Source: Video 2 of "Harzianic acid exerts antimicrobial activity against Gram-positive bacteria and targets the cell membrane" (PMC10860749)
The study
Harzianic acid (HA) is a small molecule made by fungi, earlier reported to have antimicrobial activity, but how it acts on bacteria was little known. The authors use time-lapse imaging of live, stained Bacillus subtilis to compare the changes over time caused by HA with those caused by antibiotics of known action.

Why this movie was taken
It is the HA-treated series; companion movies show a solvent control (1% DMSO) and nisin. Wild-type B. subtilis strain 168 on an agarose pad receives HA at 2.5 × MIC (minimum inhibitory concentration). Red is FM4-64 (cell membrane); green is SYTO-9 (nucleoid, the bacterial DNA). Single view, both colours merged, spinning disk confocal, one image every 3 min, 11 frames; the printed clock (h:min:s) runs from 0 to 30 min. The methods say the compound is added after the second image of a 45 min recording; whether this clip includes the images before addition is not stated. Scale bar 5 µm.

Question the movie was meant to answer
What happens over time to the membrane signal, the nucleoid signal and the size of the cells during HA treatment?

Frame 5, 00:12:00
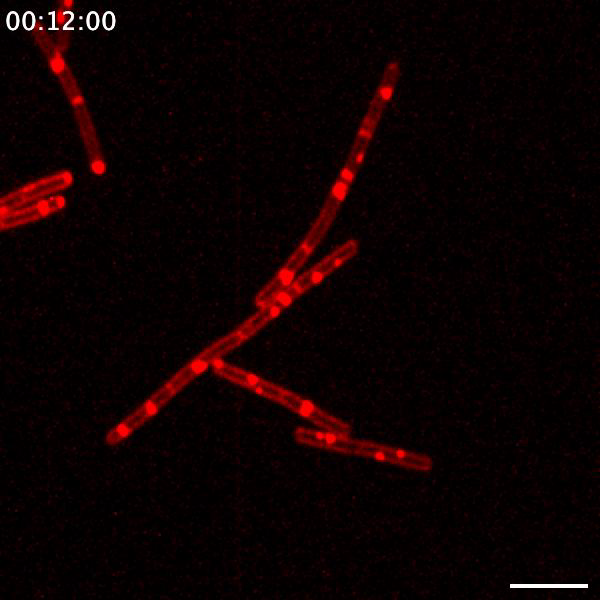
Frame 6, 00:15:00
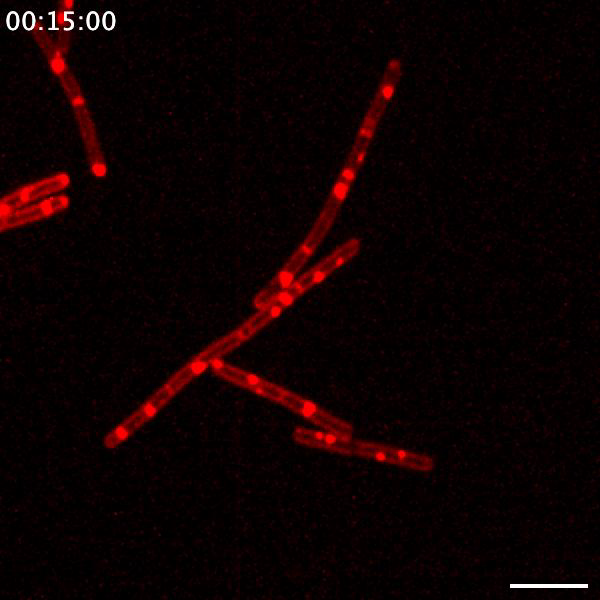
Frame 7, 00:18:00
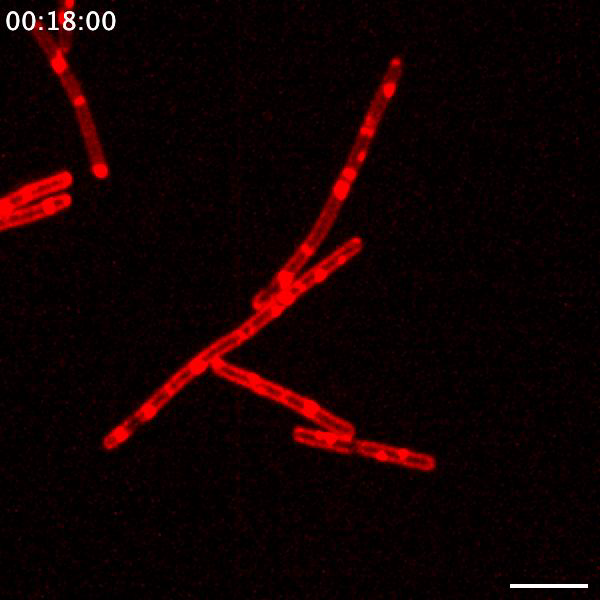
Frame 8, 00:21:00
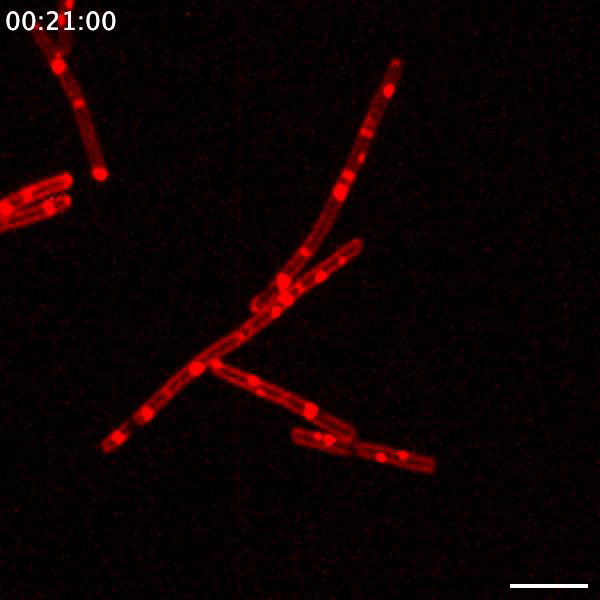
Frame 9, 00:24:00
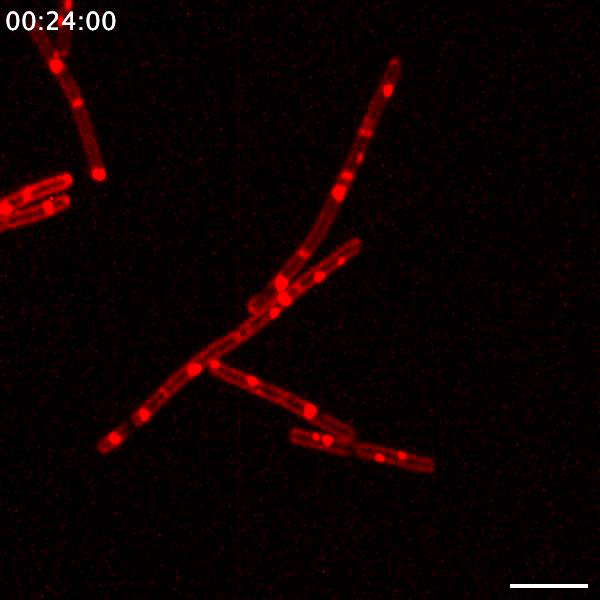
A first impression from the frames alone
Cells whose membranes have apparently failed regain length but not width. The notes measure about 6-8% re-extension after 12 min, slowing with time, with spacing between foci opening too, while cells stay about a tenth narrower. Returning turgor should restore both dimensions. Inference: axial wall yielding, possibly from autolysins that are no longer restrained (in other work, loss of proton motive force activates autolysis in B. subtilis), or residual directional wall insertion. The background asks about cell size but does not predict a rebound.

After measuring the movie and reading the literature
Collapsed bacteria slowly re-lengthen but stay thin
In one movie each of harzianic acid and nisin treatment, Bacillus subtilis cells abruptly shrink in length and width, then over 18 minutes grow roughly 5-7% longer again while their membrane outline does not get measurably wider.

What is not tested comes first: no wall label, autolysin mutant, synthesis inhibitor or osmotic test exists here, so the cause of the effect is open. What is seen is solid but comes from one field per drug.

Harzianic acid makes Bacillus subtilis lose its nucleoid stain and then collapse between 6 and 12 min. Afterwards, 5 of 5 chains with enough landmarks lengthen by 4.6-7.4% up to 30 min, with 25 of 28 intervals positive. Three intervals shorten, one or more probably from mis-paired foci, and intervals with gaps stretch most. Septa that existed before treatment agree in the two chains measured: spacing falls 7-9% and returns to 98-100% of its 6-min value. Width behaves differently. It falls 8-12% in the collapse and then shows no proportional regain in 3 of 3 chains, although one rises 4%. In paired segments length changes by +5.9 +/- 1.7% (11 of 13 longer) and width by -1.6 +/- 1.7% (4 of 13 wider).

Nisin repeats this in 3 of 3 pieces of two chains. They lose 11-12% in length and 5-7% in width, then regain 5.7-6.6% in length while width slips a further 2.5-5%. DMSO cells do not collapse, and their measured width is steady in 2 of 2 cells. Distances between separate chains hardly change, so pad stretching and zoom are excluded. 

Why only length? Published work found that osmotic swelling of this species raises length and width together, while expansion attributed to hydrolases continues without systematic widening after wall insertion is blocked (PMC9437589). The movies resemble the second, so slow axial wall yielding is my leading inference (about 40%). Passive anisotropic recovery is close behind (about 30%), helped by HA cells ending near their earlier spacing; nisin cells stop at about 94% of pre-collapse length, which fits it less well. The dye marks membrane, and the membrane may stay drawn in while the wall does something else (about 20%).

The source text reports only shortening, aggregates and gaps. Its Figure 1D plots one HA cell with a small undiscussed rise from 12 to 18 min, and a flat nisin cell. Supplementary Figure 6 shows permeabilised stills only. The part left as new is lengthening without width regain after collapse, a modest new case of a known kind, counted in two drugs and not to be extended to membrane-active agents in general.

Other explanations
1) Passive anisotropic viscoelastic recovery or partial re-inflation as solutes re-equilibrate. For: HA returns near its earlier spacing and slows. Against: width fell in the collapse and should rise too; about 30%. 2) Membrane, not wall: FM4-64 may stay drawn in laterally while the wall does otherwise. For: peak separation stays low or falls, aggregates, gaps, slight further narrowing in nisin. Against: old septa move apart, so the axial part is real. About 20%. 3) Residual directional wall synthesis: growth-machinery supply unlikely after nucleoid signal loss; untested; about 5%. 4) Imaging artefact (pad stretch, zoom, focus, tilt, gain): inter-chain distances steady, DMSO width steady; about 5%. 5) Gap opening only: rejected as sole cause since gap-free intervals extend, though gaps contribute.

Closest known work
Nearest: PMC9437589 (opened). Same: B. subtilis surface expands 10-20% after wall insertion is blocked, no systematic width change, attributed to hydrolases. Differs: cells were not collapsed by pore-forming agents. What is left as new: lengthening without width regain after such a collapse, in two movies. PMC9249789 (opened): same group; nisin gives 'stabilized and even decreased cell size'; no rebound in passages read; its figures could not be viewed. PMC12276332 (opened): model of lateral expansion at constant diameter in growing cells. PMC5343580 and PMC4729933 (search results only): membrane-active compounds linked to autolysis; dimensions not checked.

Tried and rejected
Pad swelling or zoom (inter-chain distances flat). Foci sliding (septa move apart equally). Gap opening as sole cause. Drift of the width measure over time (DMSO steady). HA-specific effect (nisin repeats it). Not used: chain C tip length, whose trace ran into a neighbour; nisin left-chain total of a check (+3.6%), which included a hot pixel and merged foci, replaced by clean foci (+6.1%); nisin septa in a check, mixed landmarks between frames 4 and 5. Nisin paired-segment width in a check (-0.9 +/- 3.0%) is too loose alone to exclude a 6% regain. Ten literature searches found no report of this rebound; openly licensed papers only.

